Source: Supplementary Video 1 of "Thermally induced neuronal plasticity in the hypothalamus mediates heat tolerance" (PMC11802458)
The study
The authors keep mice at 36 °C for weeks (heat acclimation) and ask whether neurons of the hypothalamic preoptic area change their activity, using slice recordings, in vivo imaging and neuron silencing or activation.

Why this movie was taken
It is the recording before acclimation, from a representative LepR-Cre mouse kept at normal housing temperature (22–23 °C). A Cre-dependent virus put the calcium sensor GCaMP6f (brighter when calcium rises) in leptin-receptor neurons of the anterior ventromedial preoptic area (VMPO). A head-mounted miniature microscope filmed them through an implanted lens in the freely moving mouse. Single greyscale panel; the methods describe spatial filtering and motion correction. The label at the top gives the ambient temperature, first 22C, then 36C. Blue ovals mark registered cells. Methods: 20 Hz, 2 min per focal point, 36 °C recordings starting 5 min after transfer to the heating chamber. The two recordings are joined. Playback speed and scale are not stated; no clock.

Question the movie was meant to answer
What is the activity of individual VMPO LepR neurons at 22 °C and at 36 °C in a mouse that has not been heat acclimated?

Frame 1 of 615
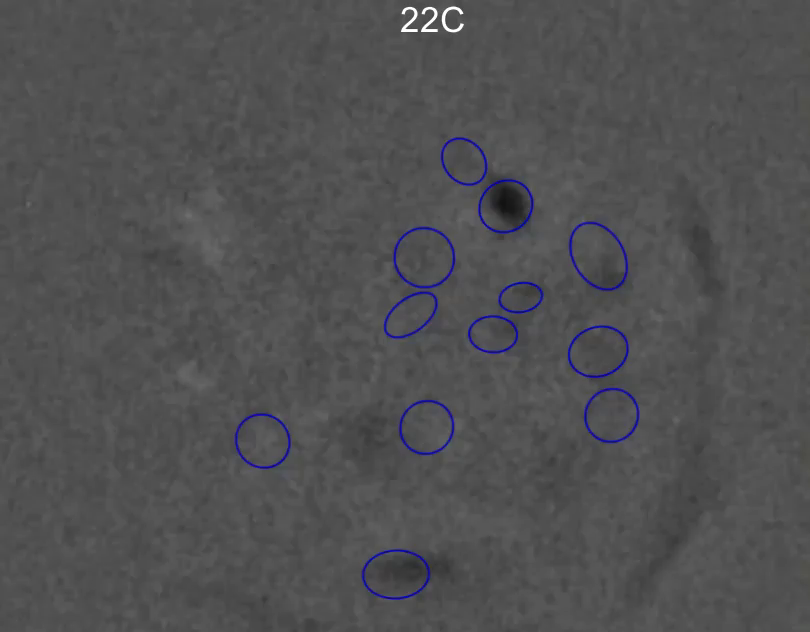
The registered cells are leptin-receptor neurons of the anterior VMPO, part of the hypothalamic circuit that sets heat loss and heat production. In other work, warmth sensed in the skin reaches preoptic neurons through the spinal cord and parabrachial nucleus, some preoptic neurons respond to local brain temperature, and activating VMPO LepR neurons lowers body temperature. When such neurons fire, voltage-gated channels admit calcium, which GCaMP6f reports as brightening that outlasts the spikes. The experiment will compare the same 12 outlined neurons at 22 °C and then at 36 °C, before any acclimation, to see which respond to heat acutely and whether any are already active.

At 22 °C, a mild cool challenge for a mouse, this population is quiet at this instant: no outlined neuron rises clearly above the surrounding tissue, and most cannot be told apart from it. One neuron is strikingly dark, and the lowermost one and a few others are faintly so. If the processing displays fluorescence relative to a baseline or average, which I infer from the flat grey field, these cells are below their own reference calcium level. The darkest is then probably a cell that is much more active at other times, rather than a dead or inhibited one. One frame cannot establish firing rates.

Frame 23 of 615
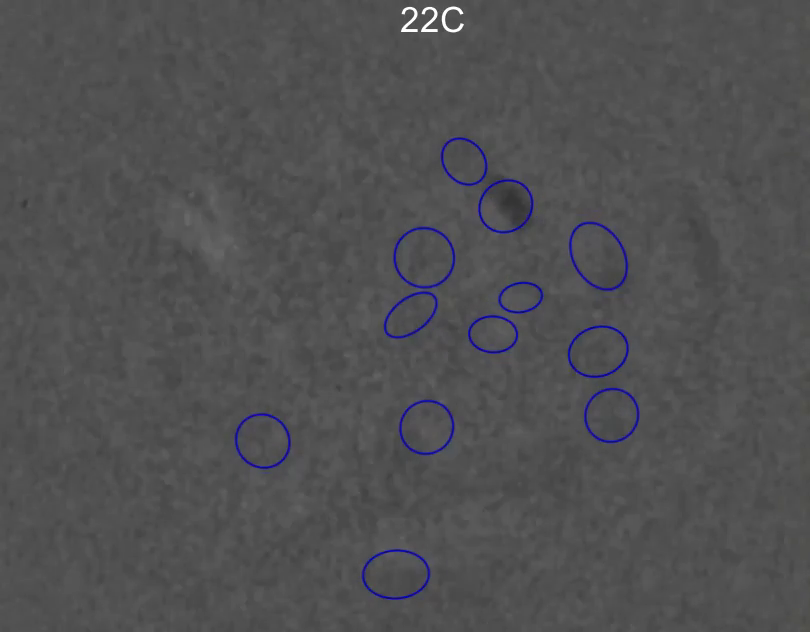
The darkest neuron moves back toward its reference level. It stays strongly dark through roughly the first half of the interval, then fades to a weaker patch on one side of its outline, and at no point rises above the surrounding tissue. If the display is baseline-relative, its calcium may be recovering from a low point as it resumes some firing.

That reading is unlikely to be the whole story, because the lowermost neuron's shading and the dark curved band outside the outlined cells, probably a vessel or the lens margin, also fade. In the companion recording of this mouse after acclimation, the same neurons again open dark and recover over the first frames. Such a shared, repeated change points to tissue, focus or illumination settling as a recording begins rather than synaptic drive.

One outlying neuron brightens faintly and briefly within its outline, then fades over the next few frames. It has no dark partner, so a small calcium transient from a few spikes is plausible. No other registered neuron clearly activates, so the population still looks largely quiet at 22 °C, although sparse spikes could go undetected by GCaMP6f.

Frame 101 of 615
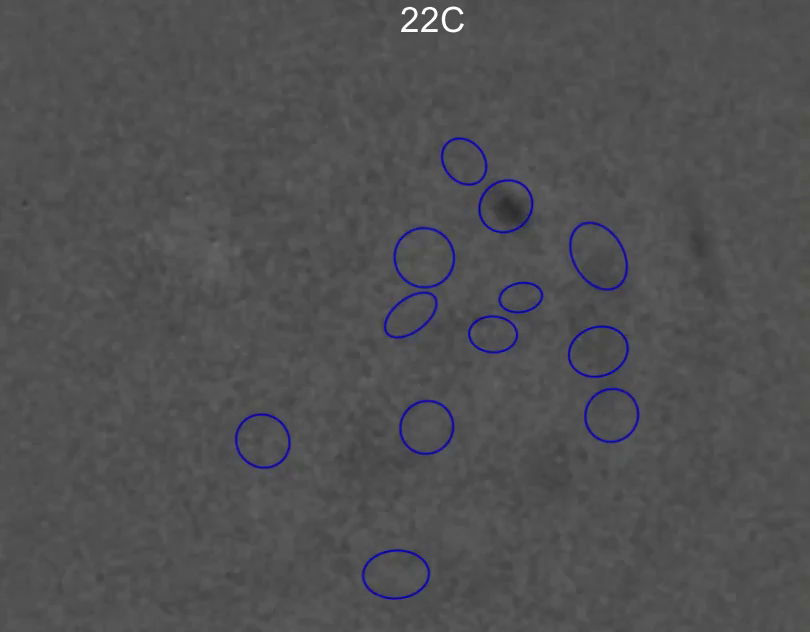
The VMPO LepR neurons stay quiet at 22 °C: over this longer stretch none of the 12 registered cells brightens and then decays as a GCaMP6f transient would. Early on the two small ovals lighten, the upper one only for a moment, but paired light and dark streaks appear in tissue outside the registered cells at the same instant, so brain movement explains this better than spiking. The quiet fits a population receiving little warm drive in the cool, though occasional single spikes could still be missed.

The darkest neuron does not continue toward its reference level. It fades again partway through, then returns to a compact dark patch, so my earlier suggestion that its calcium was recovering as it resumed firing now looks unlikely. Its dark patch also shifts within the outline, and paired streaks come back late in the interval, which points to small brain movements that motion correction leaves behind. Its persistent dimness still fits a cell resting below its own average, probably because it is more active at another time. The 36 °C recording can test that.

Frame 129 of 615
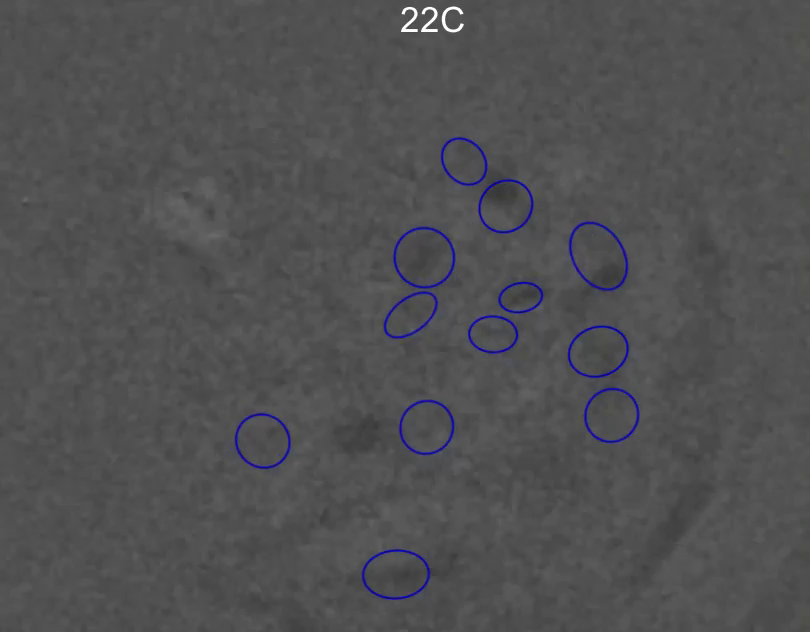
The VMPO LepR neurons still give no convincing calcium transient at 22 °C. The lowermost neuron lightens faintly partway through, but paired light and dark streaks strengthen in the tissue outside the registered cells at the same time, so displacement explains this better than firing.

The brain probably shifts under the lens as the mouse moves. The curved band beyond the cells turns from dark to light and back to dark, as a fixed structure would if it moved to and fro against a reference image. By the end, the darkest neuron's patch has weakened and slid to the edge of its outline, while several other neurons and an unregistered spot dim together, some only along one side. Shared inhibition could lower calcium in many cells, but it would not move a cell's dark patch. The darkest neuron's lasting dimness could still reflect low calcium, but its latest change should not be read as a change in firing.

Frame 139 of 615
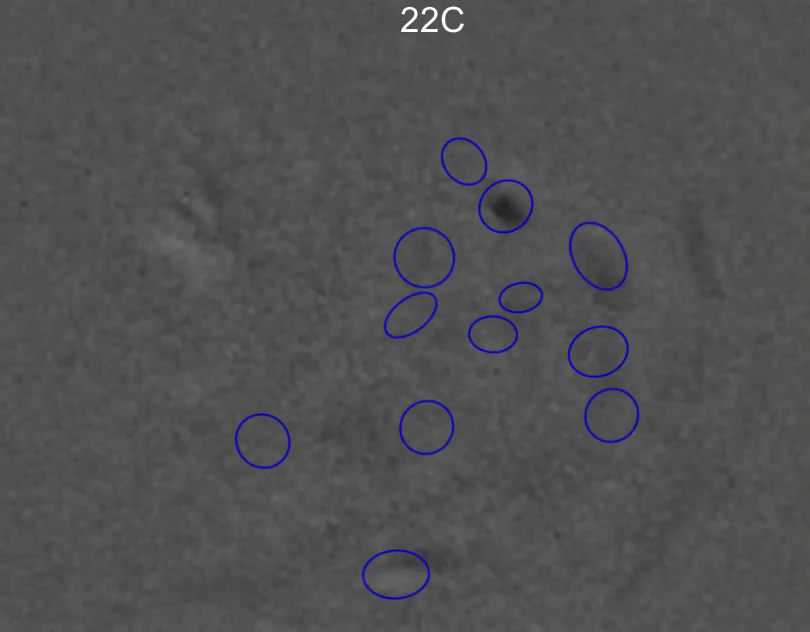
The VMPO LepR neurons remain without a clear calcium transient at 22 °C. The darkest neuron's deficit returns: its patch slides back from the edge to the middle of the outline, then deepens into a compact dark core. Recovery of the same cell-sized shape supports displacement as the cause of its earlier weakening, and suggests that its calcium stays below its own reference level, if the display is baseline-relative. A further calcium fall could add to the late deepening, but a return to focus or alignment would look the same.

Meanwhile the small oval neuron and the unregistered spot fade back toward the background. These opposite changes argue against one inhibitory input silencing the whole group. The lowermost neuron ends slightly lighter inside but with a dark upper margin, just as paired streaks reappear in distant tissue, so brain movement explains it better than firing.

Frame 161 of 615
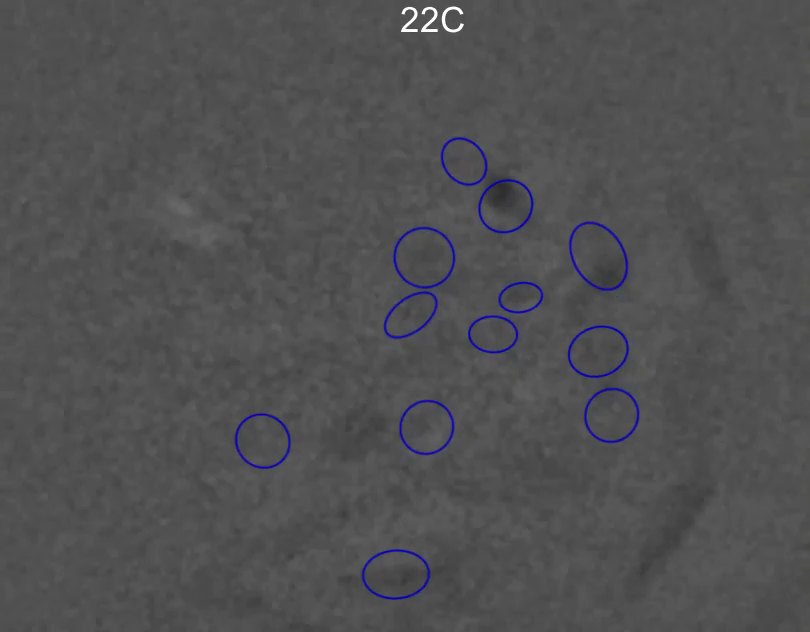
The VMPO LepR neurons remain almost silent at 22 °C, apart from one possible brief calcium rise at the start. The large round neuron goes from slightly dim to slightly bright across its body within about two frames, then falls back. It has no dark partner, so a few spikes could explain it, but the peak is too short to count confidently.

Most of what changes is the position of the tissue, as the brain appears to rock between two alignments under the lens. The darkest neuron's patch slips to the upper edge of its outline, returns to the middle, then slides up again until it spills beyond the outline. Each time it moves up, the curved band and the unregistered spot darken and the lowermost neuron loses its lightness; each time it returns, they reverse. Calcium changes would not carry a cell's patch across its outline in step with a non-neuronal structure, so movement, probably from posture or locomotion, explains these shifts best.

The tall oval neuron's darkening at its lower end follows the same pattern, so it is not evidence of inhibition. The darkest neuron stays dim in both positions, which still fits calcium below its own reference level, while any real change in its depth is masked by this movement.

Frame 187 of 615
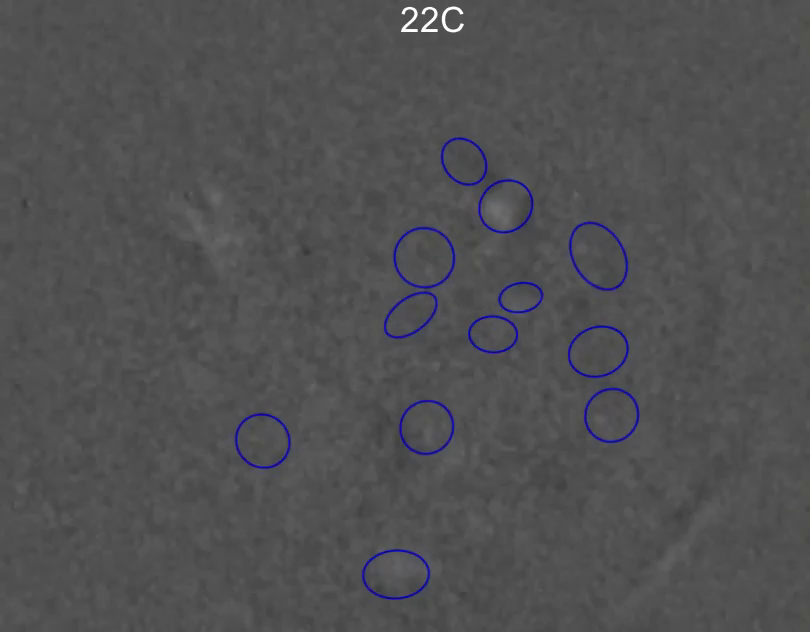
Two VMPO LepR neurons give plausible calcium rises at 22 °C, each on its own. The outlying neuron brightens sharply within its outline early on and fades over the next few frames, without a dark partner and while the curved band stays dark. That quick rise and slower fall is what a short burst of spikes would produce in GCaMP6f.

The darkest neuron follows. Its dark patch recentres and deepens early on, then fades steadily, and by the end most of the cell body is brighter than the surrounding tissue. If the display is baseline-relative, its calcium has climbed from below to above its own reference, probably because a run of spikes opened voltage-gated calcium channels. This supports the idea that its dimness marked the low phase of an active cell, but it does not need heat to become active. Movement contributes: a dark rim remains beside the bright patch, while the curved band turns from dark to light and distant streaks strengthen. Yet the cell's brightening clearly outweighs that rim, so displacement alone explains it less well than it did the earlier sliding patch.

No group joins them, so this looks like spontaneous or locally driven activity in single cells rather than a shared warm input.

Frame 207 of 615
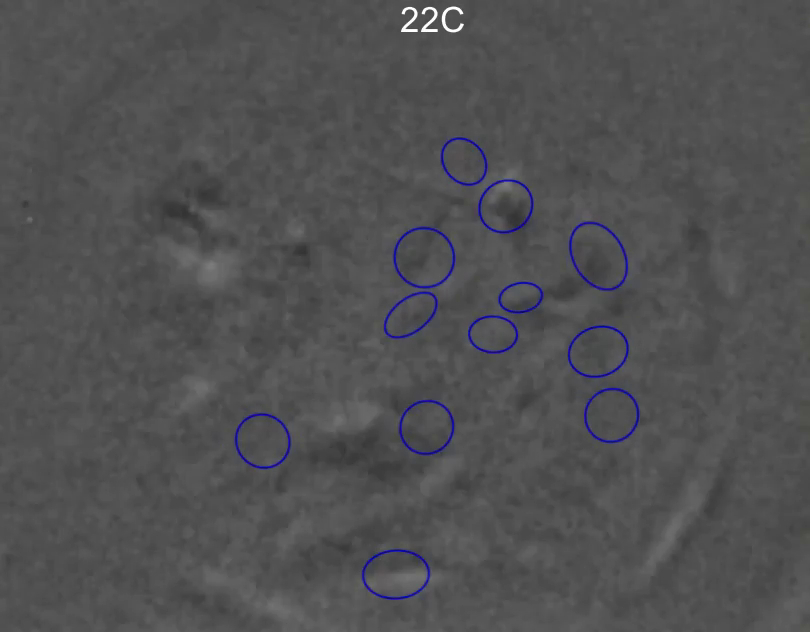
The darkest VMPO LepR neuron loses its brief brightening. Its bright area shrinks toward the lower edge, and the cell is dark across most of its body well before the end. If calcium really rose, spiking has probably slowed or stopped, letting pumps and exchangers clear calcium while GCaMP6f unbinds it. Some brightness outlasts the curved band's return from light to dark, which fits a calcium contribution.

A stronger brain shift then produces paired light and dark streaks across distant tissue, and the curved band brightens sharply. The same neuron gains a bright upper rim spilling past its outline while its core stays dark. This shows that displacement can brighten part of this cell, so I now hold its earlier calcium rise less firmly.

The tall oval neuron's lower shading and the lowermost neuron's light-dark split also fit movement, probably from posture or locomotion. No other registered neuron shows a convincing transient, so there is still no evidence of shared activation at 22 °C.

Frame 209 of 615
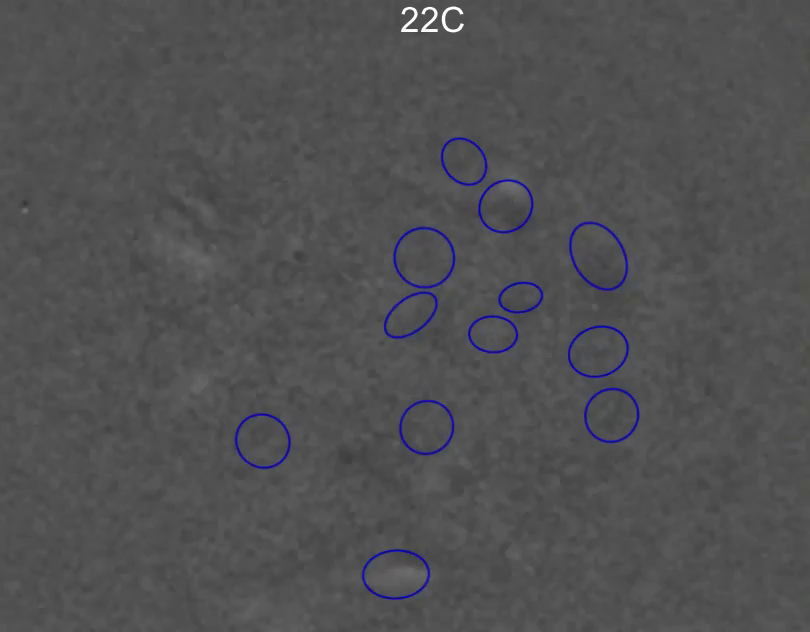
The VMPO LepR neurons do not fire together here; the brain settles back under the lens. The paired streaks in distant tissue nearly vanish within two frames, while the curved band and the tall oval neuron's lower shading fade too. So abrupt a change, shared by cells and a non-neuronal structure, fits the end of a movement better than calcium clearance, and confirms that the tall oval's dimming was not inhibition.

The formerly darkest neuron is the exception worth watching. Its dark core has largely faded, leaving a faint light cap inside the upper outline. When the tissue was better aligned earlier, this cell usually showed a compact dark patch, so its calcium may now lie nearer its own reference level, perhaps after some spiking. Residual displacement could also leave such a one-sided cap, as could the lowermost neuron's lingering pale band, so neither counts as a clear transient. The other registered neurons remain near background at 22 °C.

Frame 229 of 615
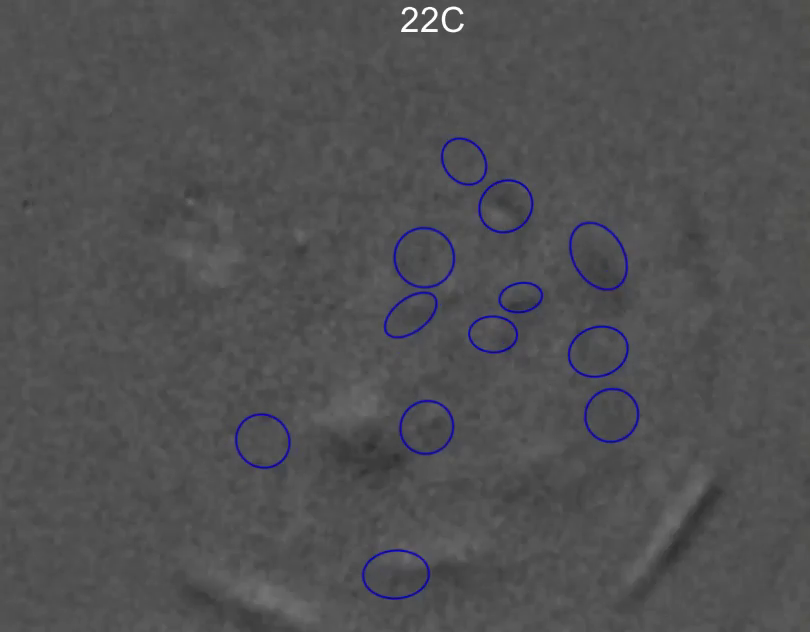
The formerly darkest VMPO LepR neuron holds slightly above its reference level for the first part of the interval, a second weak calcium rise at 22 °C that no other cell shares. In the calmer moments, when the streaks in distant tissue are faint, it is a little lighter than its surroundings instead of dark, so displacement alone does not explain the change. A low rate of spiking would do it, though a light cap at its upper edge shows that movement adds to it. By the end it has fallen back to around the reference or just below.

The brain is meanwhile displaced in repeated bouts: paired light and dark streaks appear, fade and return, then build to a stronger shift. Repeated return to almost the same alignment suggests elastic rocking under the lens, probably as the mouse moves, rather than waves of spiking. In the last shift the lighter part of the formerly darkest cell lies low and the darker part above, which is displacement rather than calcium clearance.

The tall oval and small oval neurons end with darker lower parts, but alongside such strong tissue movement this is not evidence of inhibition.

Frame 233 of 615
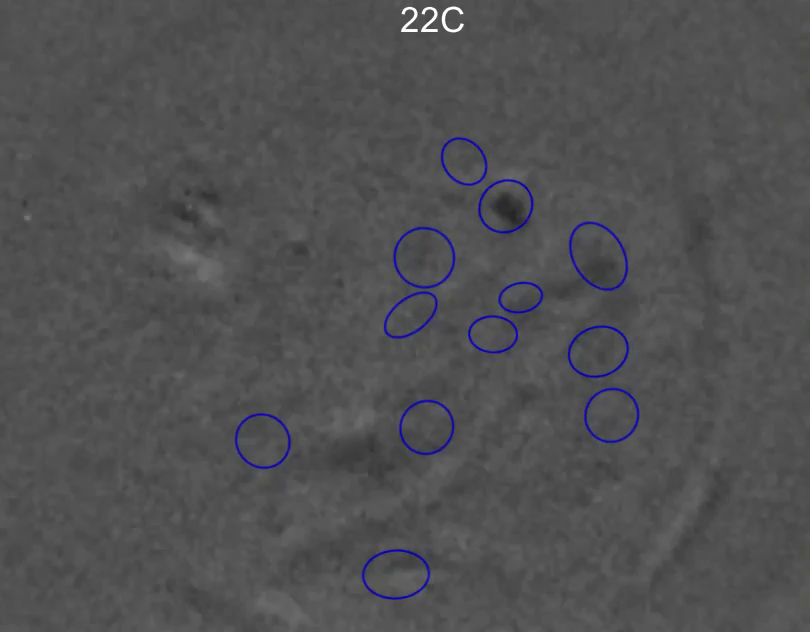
The formerly darkest VMPO LepR neuron returns to its low state. Its light lower part disappears and a compact dark core forms, already visible when the paired streaks in distant tissue are weaker, so this cell's calcium probably lies below its own reference level again, if the display is baseline-relative. Its earlier slight elevation has ended, as expected if spiking slowed and calcium was cleared.

The core then deepens over the last frames, but a pale fringe appears above the cell as the curved band darkens and a light-dark pair strengthens in distant tissue. The brain is therefore shifting again in a different way, and the added depth cannot be read purely as calcium clearance.

The tall oval neuron darkens at its lower end while the small oval neuron loses its dark lower part. These opposite, partial changes fit movement better than shared inhibition. No registered neuron shows a clear transient at 22 °C.

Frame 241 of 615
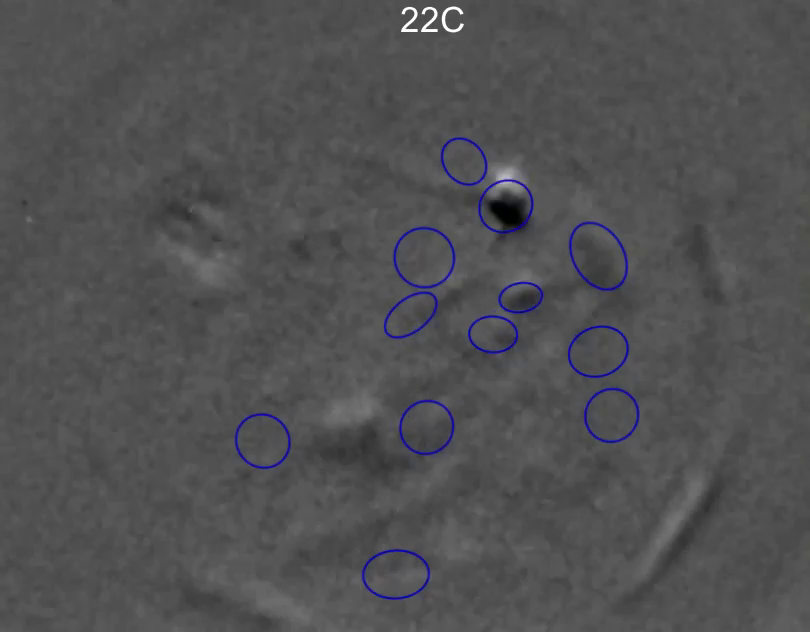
The VMPO LepR neurons show no convincing calcium transient at 22 °C; the brain settles briefly, then shifts strongly under the lens. In the calmer phase the streaks in distant tissue weaken and the darkest neuron's core softens, yet averaged over the cell body its deficit is as deep as before. The low state therefore does not depend on the tissue shift, which supports calcium below this cell's own reference level, if the display is baseline-relative.

As the shift builds, that neuron gains a bright cap spilling above its outline and a nearly black core below. The small oval neuron and the unregistered spot show weaker light-over-dark pairs, and the curved band brightens beside a dark edge. A bright cell body moved upward from its reference position would leave this pattern. The cell probably has strong resting GCaMP6f fluorescence, from high expression or resting calcium, which would exaggerate its motion signal. Neither its cap nor the small oval neuron's darkening is therefore evidence of excitation or inhibition.

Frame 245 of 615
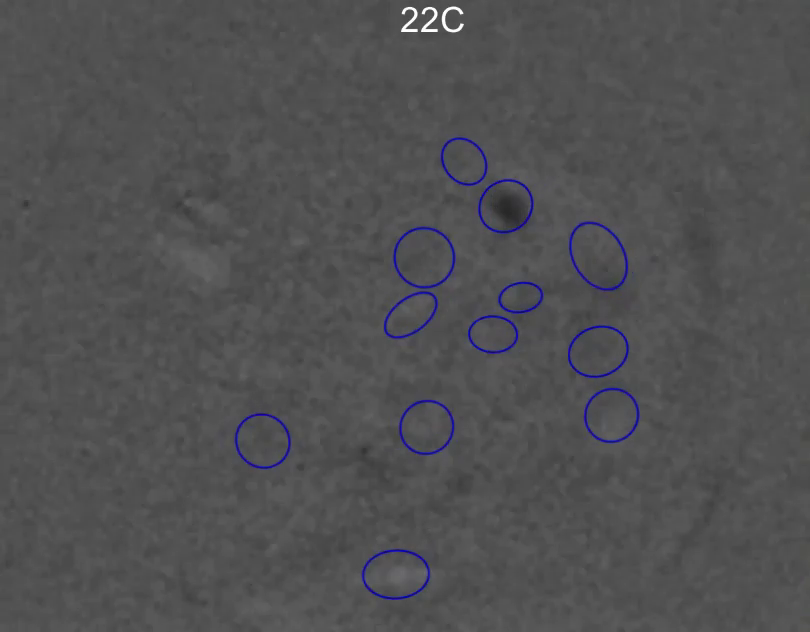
The brain springs back to near its reference alignment, and the VMPO LepR neurons show no clear calcium transient at 22 °C. The darkest neuron's bright cap and nearly black core fade together, as do the curved band, the small oval neuron's shading and the unregistered light-dark pair. This joint reversal supports displacement, rather than firing or inhibition, as the cause of the preceding contrast.

With most of the movement gone, the darkest neuron keeps a soft, moderately dark patch centred in its body. That is better evidence than the earlier black core that its calcium lies modestly below its own reference level, if the display is baseline-relative, though a slight focus change could contribute.

The lowermost neuron keeps a faint light centre as the distant streaks weaken. I earlier blamed its lightness on movement, but a slightly raised calcium level, hidden whenever the tissue shifts, is now also possible. It is too weak to count as a response.

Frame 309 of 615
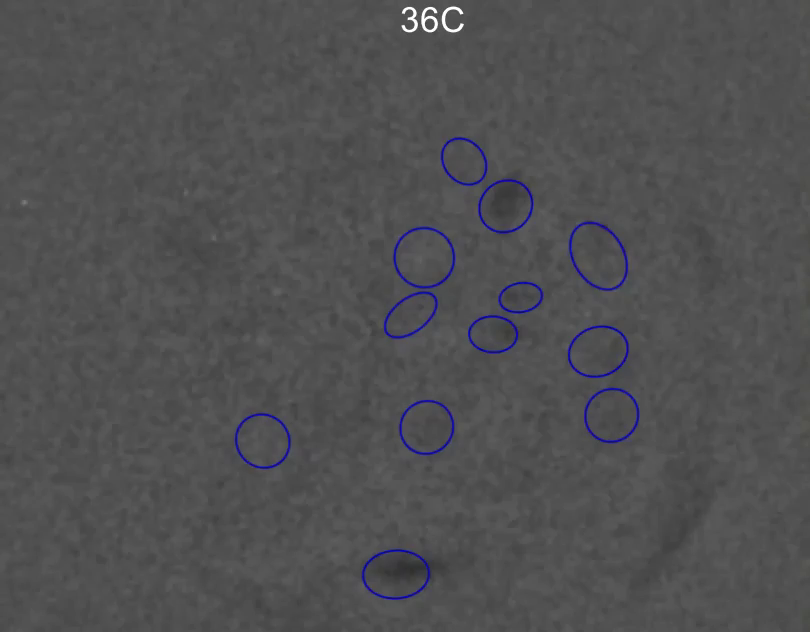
The VMPO LepR population finishes its 22 °C recording without a group response, and no registered neuron is visibly excited as the 36 °C recording opens. Over the last 22 °C stretch the darkest neuron stays weakly dim, its pale cap coming and going with tissue movement, while the lowermost neuron's faint lightness never grows into a response.

At 36 °C the lowermost neuron is distinctly dark, the formerly darkest one is diffusely dim, and the lower of the two small ovals is shaded along one side. The two recordings are joined and the mouse had been in the heat for at least five minutes, so this jump is not rapid inhibition at heat onset. The lowermost and formerly darkest neurons, with the curved band, were also dark when the 22 °C recording opened, so this is probably tissue, focus or illumination settling as a recording starts, not low firing. The lowermost neuron's shading also spills past its outline, which fits altered alignment. One moment cannot show that the cells fail to respond to heat.

